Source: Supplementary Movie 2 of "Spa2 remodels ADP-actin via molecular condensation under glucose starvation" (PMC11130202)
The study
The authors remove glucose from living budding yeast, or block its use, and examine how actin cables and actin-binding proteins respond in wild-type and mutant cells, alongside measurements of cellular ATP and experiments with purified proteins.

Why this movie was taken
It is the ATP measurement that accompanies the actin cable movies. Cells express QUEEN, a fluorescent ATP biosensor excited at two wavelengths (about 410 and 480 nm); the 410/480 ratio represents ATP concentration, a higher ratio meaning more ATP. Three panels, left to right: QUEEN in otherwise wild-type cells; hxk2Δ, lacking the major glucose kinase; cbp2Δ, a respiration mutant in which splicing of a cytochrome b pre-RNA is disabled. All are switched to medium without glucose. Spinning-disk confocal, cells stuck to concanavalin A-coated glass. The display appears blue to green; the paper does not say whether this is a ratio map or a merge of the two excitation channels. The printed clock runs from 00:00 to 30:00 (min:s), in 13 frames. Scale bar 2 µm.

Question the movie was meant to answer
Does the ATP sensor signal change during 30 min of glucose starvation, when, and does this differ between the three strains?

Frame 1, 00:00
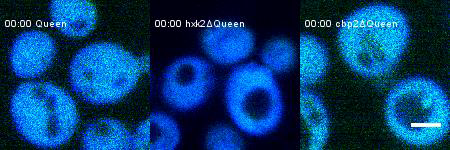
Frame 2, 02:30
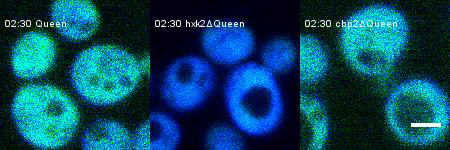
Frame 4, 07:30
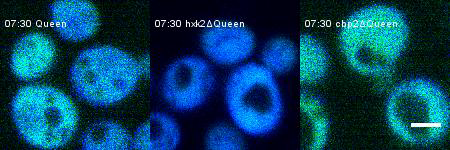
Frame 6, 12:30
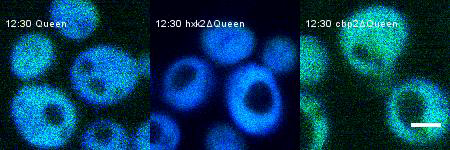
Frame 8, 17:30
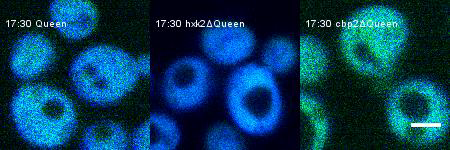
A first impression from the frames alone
Hxk2Δ cells show no abrupt dip, only a slow slide; a sensor or display ceiling could hide an early dip. Seen: hxk2Δ cells hardly change by 02:30, when wild type shifts strongly, then drift steadily to 30:00 with no rebound. They start nearer the presumed high-ratio state, and their panel is brighter, less grainy and has a different background. Two readings compete. Inference 1: ATP spending and supply are already set differently, so there is no crash and also no rebound. Inference 2: the sensor starts near saturation or the 410-type signal is clipped, so a real early loss is compressed until ATP reaches the responsive range. The second would turn the apparent protection into a readout effect. The brightest cell is the one most likely to be affected by clipping.

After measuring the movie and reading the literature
Mutant yeast keep ATP signal when glucose vanishes
In one field, six of six yeast cells lacking the main glucose kinase showed no early crash in an ATP sensor after glucose removal, only a slow slide; a clipped display does not explain this, and a saturated sensor probably does not.

Two checks that would settle this cannot be run here: calibrating the sensor inside hxk2Δ cells, and measuring raw, unclipped images. What follows rests on a display movie of one field per strain and on the paper's own figures.

When glucose is removed, wild-type yeast lose ATP-sensor ratio almost at once and then recover. The first reader saw that hxk2Δ cells, which lack the major glucose kinase, do neither, and asked whether a ceiling in the display or the sensor hides an early fall.

The observation holds. In 6 of 6 hxk2Δ cells the blue/green ratio changed by only +2 to -9% by 02:30, while 6 of 6 wild-type regions fell 23-50% and 4 of 4 cbp2Δ cells fell 18-33%. In 6 of 6 hxk2Δ cells the ratio is lowest at 30:00, down 18-32%. A measure insensitive to black point gives the same shape, 1.01 at 02:30 and 0.75 at 30:00. Four of the six did fall 5-9% early, so 'no crash' is right but 'no early change' would be too strong.

The display explanation fails for a large dip. Three of six cells have almost no clipped blue, none has clipped green, and wild type is clipped yet still dips. Simulated 20% losses stay visible. The bluer starting hue means little, because panel black points differ.

A sensor ceiling is unlikely but not excluded. The unstarved hxk2Δ ratio is slightly below wild type, inside the range the authors call proportional, and it falls to about half under 2-DG. The paper's population counts of cables, Spa2 and a Spa2 fragment also show no response in hxk2Δ. My own counts in the other movies are weaker support: cables brightened early in 3 of 4 wild-type, 2 of 2 cbp2Δ but also 1 of 4 hxk2Δ cells; Spa2 contrast rose in 1 of 3, 2 of 2 and 0 of 2.

The paper already reports that ATP in hxk2Δ is insensitive to rapid starvation, at about 0.97 at 5 min and 0.95 at 30 min. Only the slow slide is left over, and that 30-min value speaks against it as a general effect. Green rising while blue falls argues against plain bleaching, and wild type and cbp2Δ do not slide in the same way late on, but photoconversion, exposure or an unusual field remain possible. A second hxk2Δ field imaged only at 0 and 30 min would separate these.

Why hxk2Δ is protected is untested here. The finding is mostly a published result, with the suspected display artefact largely excluded.

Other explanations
Display clipping hides a WT-sized dip: about 2%. A loss of a few per cent could be blunted in the 3 clipped cells.
Sensor ceiling hides a WT-sized ATP fall: about 8%. Against: baseline at or below WT, stated linear range, strong 2-DG response, population cable and Spa2 data. For: no calibration in this strain, 2-DG with antimycin (Methods) is harsher than glucose removal, WT baseline in Fig R1 is very broad, and the ratio changes little in the first 5 min by the slope measure (1.00, 1.01, 0.99), which is weakly what a ceiling would give, although per-cell ROIs decline from the start in 4 of 6.
Slow slide as an imaging or display effect (405-nm photoconversion, focus, exposure): about 50%. For: population 30-min value 0.95, ns; the panel's settings differ. Against: plain bleaching cannot raise green; in the last 15 min WT regions changed -7 to +12% and cbp2Δ +0.5 to +12%, against -5 to -20% in hxk2Δ, though exposure may differ.
Slow slide as a real ATP decline in this field: about 35%. Sampling of an unusual field or display gamma: about 15%.
Acidification: expected to push the ratio the other way (inference, untested).

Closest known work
PMC11130202 (source, opened): same strain, sensor and treatment; reports the missing early drop at 5 min. Left over: only the slow slide in 6 of 6 cells of one field, which its own 30-min population value does not support.
PMC9018071 (opened in passages): QUEEN in yeast ATP-homeostasis mutants and near-complete ATP loss 2 min after 2-DG; no hxk2Δ glucose removal in the passages read.
PMC10793178 (opened in passages): another ATP sensor with 2-DG and antimycin distinguishes fermenting from respiring cells; no hxk2Δ strain in the passages read.
PMC13131599 (opened in passages): yeast ATP falls sharply within 15 min in 0.02% glucose and recovers to about 60% by 90 min; no hxk2Δ passage returned.
PMC6720308 (review, opened by keyword): nothing returned on hxk2Δ ATP.
PMC10228819 (abstract only): Hxk2 in the nucleus on starvation, not ATP.

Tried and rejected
Comparing absolute hue between panels: rejected, black points differ. Watershed masks merged the small right-hand hxk2Δ cell with the largest one, so hand-placed regions were used. Clipping as the cause: rejected. Green black-point offset as the sole cause of the slide: rejected; slope falls to 0.75 with intercept near -20, and adding 20 to green still leaves -17 to -29% in 6 of 6 cells. Frozen or repeated hxk2Δ frames: none. Whole-panel cable and Spa2 contrast as strong independent proof: downgraded after per-cell counts. Searches on hxk2Δ, starvation and ATP and on starvation-induced cable changes found no independent hxk2Δ ATP time course in the titles and abstracts returned.

